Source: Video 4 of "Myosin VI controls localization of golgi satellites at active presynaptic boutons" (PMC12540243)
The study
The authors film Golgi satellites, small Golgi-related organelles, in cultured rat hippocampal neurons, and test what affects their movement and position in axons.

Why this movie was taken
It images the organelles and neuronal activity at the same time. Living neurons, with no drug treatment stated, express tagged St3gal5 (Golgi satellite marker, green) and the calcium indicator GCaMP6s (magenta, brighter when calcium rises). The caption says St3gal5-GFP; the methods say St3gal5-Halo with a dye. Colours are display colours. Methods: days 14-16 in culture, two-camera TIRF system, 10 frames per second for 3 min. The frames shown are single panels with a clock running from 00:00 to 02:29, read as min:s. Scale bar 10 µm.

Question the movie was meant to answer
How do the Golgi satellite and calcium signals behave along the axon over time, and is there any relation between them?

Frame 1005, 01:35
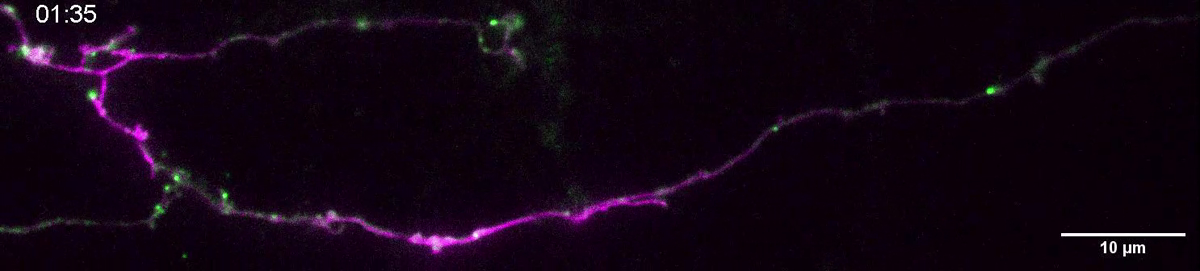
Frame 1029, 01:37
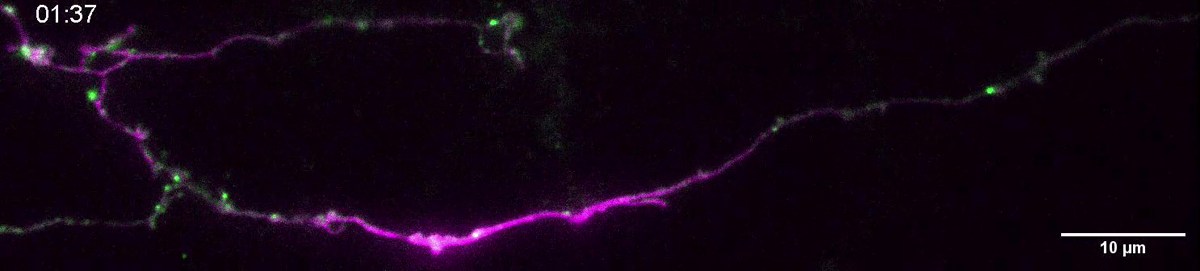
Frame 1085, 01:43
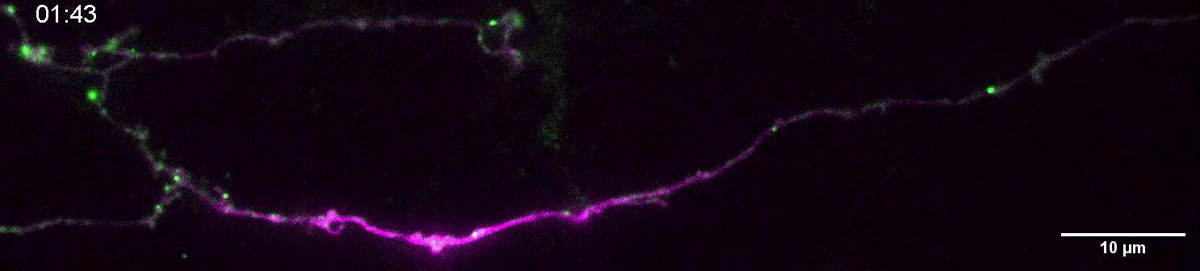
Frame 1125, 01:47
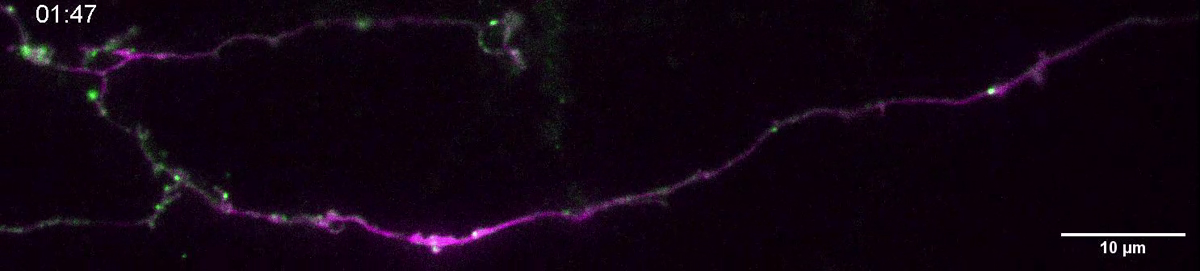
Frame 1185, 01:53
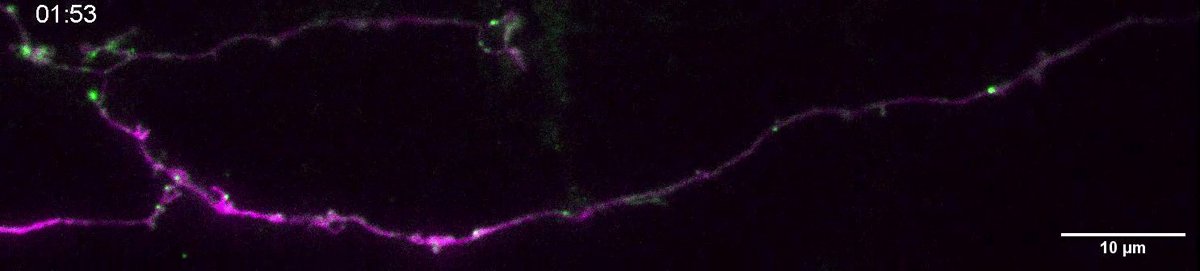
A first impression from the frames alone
Linking segment and lower branch point meet at a sharp calcium boundary seen from both sides, possibly two abutting neurites. Seen: at 01:34-01:38 GCaMP6s fills the linking segment and stops abruptly just short of the lower branch point. Its lower end looks like a tapered tip that points slightly away from the St3gal5-labelled path into the branch point. At 02:03-02:04 the branch-point domain fills and ends in a small bright knob at nearly the same place, while the linking segment is dim. The two ends appear offset sideways by a few tenths of a micrometre and overlap slightly. Inference: this could be two neurites touching, or a very thin neck, rather than one continuous axon. That would explain the unreliable coupling in the notes without special channels or stores. It would also change which routes satellites can take. The shared rise at 01:53 and the brief transient near 00:16 could then reflect common drive.

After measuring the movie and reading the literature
Two touching nerve fibres may pass as one
In one movie, nine of nine one-sided calcium events stopped at the same narrow line on what looks like one nerve fibre, with differently shaped ends on each side, so it is probably two fibre ends that touch, although the cell interiors were never tested directly.

The tests that would settle this, dye bleaching across the join and electron microscopy, cannot be run on a movie. What follows is one junction in one film, and separate cytoplasm is inferred.

The lower branch point looks joined to the upper network by a short linking stretch. When the link lights up at about 01:35, GCaMP fills it down to a small spur, about 1 µm long, that points off the St3gal5 path, and the branch point hardly changes. When the branch point lights up at about 02:03, the signal runs through a thin neck into a round knob beside the base of that spur and stops. Per-pixel regression separates two complementary shapes lying side by side.

Twelve events were measured across the junction. Nine were one-sided, four from the link and five from the branch side, and all nine stopped within 0.4 µm of each other; the five best fits agree within 1 px. The strong edges are 0.32-0.42 µm wide, close to the blur of a single punctum (0.29 µm). Six edges of other domains in the movie fade over 10.5-16 µm. Drift and saturation do not explain this.

My reading, at about 75%, is that two neurite ends touch. Calcium-bound indicator should blur an edge in shared cytoplasm within seconds; that step rests on general knowledge and on the wide edges elsewhere.

Several results go the other way. Three of twelve events were on both sides, and three of six detected link events coincide with branch events, more than chance (p = 0.02). During the 01:35 event the neck rose slightly more than halo predicts, although the knob did not. The link gained a little signal late in the film, probably halo. The two sides may share drive, belong to one neuron, or be weakly coupled. A single axon with a plug or very thin neck stays possible. No satellite was clearly seen to cross, but that test is weak.

The source paper shows this field in Fig. 4e-f. Its kymograph starts almost at the boundary, and a sliver at the left margin shows the switch, but the text does not mention it. The supplement is a reagent table. The link is almost wholly outside the plotted line, so the finding hardly touches the paper's measurement.

That touching processes are hard to assign is known (PMC5535952). What is left is a single instance. It is useful mainly as a caution: satellite routes and activity coupling should not be read across this join.

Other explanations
1. One axon with an extremely thin neck or plug at the edge, ~13%. For: continuous green path, 3 shared events, and the small neck excess in event 1006. Against: the visible neck (s ~108-112) lights with the branch side and lies on the other side of the knob from the edge; the link has its own end pointing elsewhere; the link shows little rise during ~25 s of high signal next to it.
2. Local calcium clearance or stores in continuous cytoplasm, ~5%. Against: it must hold from both sides in 9 of 9 one-sided events within a sub-0.5 µm step, and also hold back mobile GCaMP. Not tested with drugs.
3. One axon that broke and resealed around the start of activity, ~6%. For: only one clear shared event before frame 1000, and calcium rises through the movie, as could happen with light damage. Against: shared events at 1189 and 1378; no gap opens.
4. Imaging artefact, ~1%. Against: drift at most 0.3 px, saturated branch-point pixels at most 2%, and the two sides switch independently.

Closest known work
Nearest opened outside the source: PMC5535952 states that in densely labelled tissue signals from intermingled processes cannot be assigned to single neurons. Same general problem; it does not show an end-to-end contact exposed by calcium.
PMC12540243 (source, opened): same field; the edge lies at the margin of Fig. 4f, undiscussed.
PMC11652138 (opened, passages): activity affects mitochondria only in synaptically connected segments of an axon; no sharp calcium edge in the passages read.
PMC6664352 (opened, passages): review on reading axonal calcium; nothing on abutting fibres in the passages read.
Left as new: only this one instance, where activity on both sides reveals a join hidden in the organelle channel. Ten searches found no paper with the same case.

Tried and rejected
1. Satellite crossing (would refute): a punctum enters the knob from the branch side and goes back (~400-500). A faint one moves down the link from ~874 and is lost before the edge while neck signal rises near 880. No clear crossing, but with dim cargo and 1 in 3 frames kept this is inconclusive.
2. Other sharp edges: between s = 20 and 720 the lowest neighbour correlation is at s = 98 (0.38). Lower values at 720-960 lie in a weak, mostly silent stretch.
3. Spill-over test for event 1006: knob is within halo, neck slightly above it. This goes against a complete block.
4. Order of the two sides at frame 208 is below the 3-frame sampling.
5. The first version counted 4 of 4 events, including the plateau that continues event 1285; replaced by 9 of 9 separate one-sided events.

